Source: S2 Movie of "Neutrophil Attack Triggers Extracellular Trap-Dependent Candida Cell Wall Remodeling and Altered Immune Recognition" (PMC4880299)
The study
The authors put hyphae (filaments) of the fungus Candida albicans together with mouse neutrophils and ask how this encounter affects the fungal cell wall, using live imaging, stains for wall components, fungal mutants and infected mice.

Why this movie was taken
It is part of the basic description of the encounter, using live fungus of strain SC5314-GFP. Before filming, the hyphae were biotinylated and coated with streptavidin-Alexa 647, which marks protein of the cell wall; wall made after labelling carries no label. Neutrophils, purified from mouse bone marrow, were added in an imaging dish at 37°C. Only the far red channel (streptavidin, shown in red) is displayed, as a single panel; the neutrophils and the fungal GFP are not shown in this channel. The companion S1 Movie shows the green, far red and DIC channels. Six frames, taken one minute apart with 2x2 binning; no clock or scale bar is printed. It is one representative of 13 timelapses.

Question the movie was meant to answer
Does the streptavidin label on the hyphae change while neutrophils are present, and if so where and over what time?

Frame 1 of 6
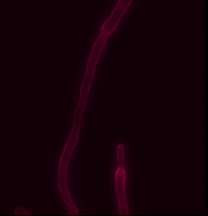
The system is the wall of *Candida albicans* hyphae just before a neutrophil reaches it. From other work, this wall has an outer coat of mannosylated proteins over an inner layer of β-glucan and chitin, and the coat partly hides the glucan from immune receptors such as Dectin-1; how well it does so on hyphae depends on growth conditions (PMC8775328). Hyphae lengthen by adding new wall at the tip, while older side wall stays mostly in place. Biotin-streptavidin therefore tags the proteins exposed at labelling, and the movie asks whether neutrophils, which can deliver oxidants and proteases onto hyphae too long to engulf, alter that tagged layer.

At this point the labelled coat looks continuous. The long hypha carries label along both flanks, brightest at its edges as expected for a surface shell, and it passes unbroken through a constriction that is probably a septal junction. The shorter hypha narrows abruptly into a dimmer end segment, below which its shoulder is the most strongly labelled wall in view. Because that segment and its rounded end carry label, they existed before labelling; their dimness may reflect younger, protein-poorer wall or simply a thinner tube. Neutrophils are invisible in this channel, but the companion DIC view of the same field shows one lying a little more than a hyphal width from the long hypha, not yet touching it. The intact coat is therefore the state before contact.

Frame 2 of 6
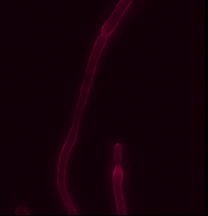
The long hypha begins to lose tagged protein signal where a neutrophil has just landed. About midway between the septal constriction and the lower bend, its label falls by up to a third in this minute, while labelled wall elsewhere loses only 5-10%, as gradual bleaching would give. The fading is one-sided: one flank drops to about half and the opposite flank hardly changes. In the companion DIC view of the same field, a neutrophil absent from the hypha a minute earlier now lies across this stretch, with most of its body on the fading flank. The first change is thus confined to the contact, and it shows within a minute of arrival. Proteases or oxidants from the neutrophil could both act this fast; this channel cannot tell them apart.

The hyphae also move. The shorter hypha shifts toward the long one by about a third of its width, although no neutrophil touches its visible part, so fluid flow or pushing from outside the field is more likely than tugging there. Its end segment keeps its length and rounded, labelled tip, and its shoulder stays brightest, so uncontacted wall is simply carried along intact.

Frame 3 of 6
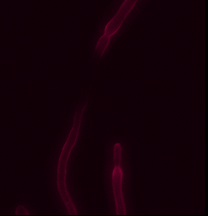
Under the neutrophil, the long hypha's tagged protein signal collapses. Within this minute the partly faded patch becomes a gap about six hyphal widths long, from just below the septal junction to the wall above the lower bend, with only a faint trace near its margins. Wall outside it has lost only about a tenth since the start, so general bleaching cannot explain the gap.

The companion DIC view of the same field shows the neutrophil now flattened and drawn out along this segment, its body covering the gap and thinner margins reaching slightly beyond. The filament continues through the gap, and a spot of fungal GFP inside it stays compact and bright, so the hypha has neither broken nor tilted far out of focus. The coat signal itself has gone. The neutrophil could have cut away or shed the tagged mannoproteins, or its oxidants could have destroyed the dye while the protein stayed.

The septal region also swings sideways by about a third of a hyphal width while the lower bend hardly moves, probably because the spreading neutrophil pushes or bends the filament. Such a small sideways bend would not by itself darken the segment.

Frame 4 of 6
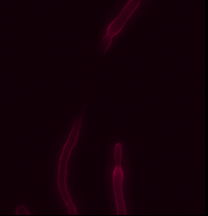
The loss of tagged wall protein signal persists and spreads along the long hypha in both directions, more slowly than before: the gap grows from about six to eight hyphal widths. Toward the septal junction, one flank of the segment just below it has faded to a haze while the opposite flank survives as a tapering line. At the other margin the wall above the lower bend has dimmed to a faint thread, which again persists better on the surviving side.

The companion DIC view explains both the spread and the asymmetry. The neutrophil now stretches from the septal constriction almost to a bright spot of fungal GFP above the lower bend, just beyond the gap at each end, and most of its body lies along the flank that fades first. The label is thus lost as the cell extends its contact, and earlier where more of the cell presses on the wall. Proteolysis and shedding would fit, as would oxidants destroying the dye. No released label accumulates beside the hypha or in the neutrophil lying over it.

The upper segment has shifted sideways again, but the GFP spot within the gap stays bright, so bending out of focus is unlikely to be the cause. The wall above the junction and the shorter hypha keep their label apart from slow bleaching.

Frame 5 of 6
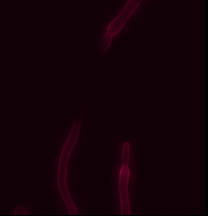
The long hypha's label-poor zone holds, and its spread has nearly stopped: the gap lengthens by only about 5%. At the margin above the lower bend, the faint thread on one flank has gone, so both flanks now fade out at about the same level. Just below the septum the surviving flank still tapers at about the same place, though it dims by about a fifth, rather more than bleaching alone.

In the companion DIC view the neutrophil stays stretched along the same segment, no longer extending at either end. The loss therefore stops where the cell stops, as expected if enzyme or oxidant acts at or very near the contact. In macrophages, a cuff around a partly engulfed hypha helps hold reactive products in the enclosed space (PMC5897098); this neutrophil may form something similar, but no seal is visible.

The shorter hypha, which has no neutrophil on its visible part, swings away from the long one by about two thirds of its width, reversing its earlier movement, yet its coat and dim end segment remain intact. Movement alone therefore does not remove the label.

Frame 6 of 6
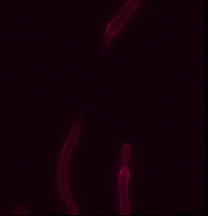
The long hypha still lacks detectable tagged coat along its middle, now for a fourth consecutive frame. A little more signal fades just below the septal junction: the hazy flank is reduced to a trace at the constriction, and the opposite flank loses about a third of its brightness. The lower margin does not move. The wall above the junction keeps its coat, as does the shorter hypha, which slides back slightly along its axis as a unit; both have dimmed by about a quarter since the start, as expected from bleaching.

The companion DIC view still shows the neutrophil stretched between the septal constriction and the GFP-bright spot above the lower bend, close to the limits of the gap. The late fading thus lies under its upper end, where contact may be newer or weaker.

Overall, fading began within a minute of contact, most of the label vanished in the next minute, and slower trimming at the edges followed, with no recovery while the neutrophil stayed. Contact-limited attack by the neutrophil, through shedding of wall protein or destruction of the dye, explains this best, since the hypha remains in focus through the gap. If the protein coat is truly lost, underlying β-glucan could become more exposed to Dectin-1; neither that nor new, unlabelled wall can be detected here.

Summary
*Candida albicans* hyphae carry an outer coat of mannoproteins over a glucan-chitin skeleton. Streptavidin reports the coat proteins tagged before filming. At 0 min (frame 1) the coat is continuous, and the companion DIC view of the same field shows a neutrophil near the long hypha but not touching it. By 1 min the neutrophil lies across the middle of this hypha, and label there has fallen by up to a third, mainly on the flank carrying most of the cell. By 2 min the neutrophil has flattened along the filament and nearly all label under its body is gone, over about six hyphal widths. At 3 min cell and gap have lengthened together, the gap to about eight widths. From 4 to 5 min the spread almost stops, with a little more fading just below the septum. The label does not recover. The shorter hypha moves but, uncontacted in view, keeps its coat apart from bleaching. Local shedding of wall protein or destruction of the dye by oxidants would both fit.

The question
Yes. The streptavidin signal disappears along the middle of the long hypha, starting by 1 min, nearly complete by 2 min, and lasting to the end at 5 min (frame 6). The far red channel alone cannot place the neutrophil, but the companion view shows that the gap matches its position and extension. Wall without a neutrophil loses only about a quarter of its signal over the whole movie, as bleaching would give. Tilt out of focus is unlikely, because the filament and a compact GFP spot remain sharp inside the gap. There is no neutrophil-free dish here, but the companion movie of UV-inactivated hyphae shows slow, even fading for 11 min and then an abrupt local gap within 1-3 min of neutrophil attachment. A live fungal response is therefore probably not required. Whether protein is removed or the dye is destroyed remains open. The companion Hwp1-GFP movie also loses wall signal under neutrophils, so the effect is not peculiar to the streptavidin dye, although GFP can be damaged too.

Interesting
1. Strong loss ends near the septal constriction at one side and near a GFP-bright spot at the other. The neutrophil ends close to both, so contact explains the limits without a special wall boundary; the junctions may still limit how far the cell spreads. Low confidence. Test: compare gap edges, neutrophil outlines and septa in many movies.

2. One flank fades before the other, and it is the flank carrying most of the neutrophil's body. This suggests that loss follows the closeness or age of contact. The match is clear in this movie, but it is one encounter. Test: three-dimensional imaging with a neutrophil membrane dye and a second wall stain such as a chitin dye, which should remain if only the protein label is lost.

3. No released label gathers beside the gap or in the neutrophil lying over it. The dye may be destroyed, or fragments may disperse or be quenched. Moderate confidence in the absence, low in its meaning. Test: use an oxidation-resistant tag, inhibit NADPH oxidase or proteases separately, and look for label in neutrophils and medium.

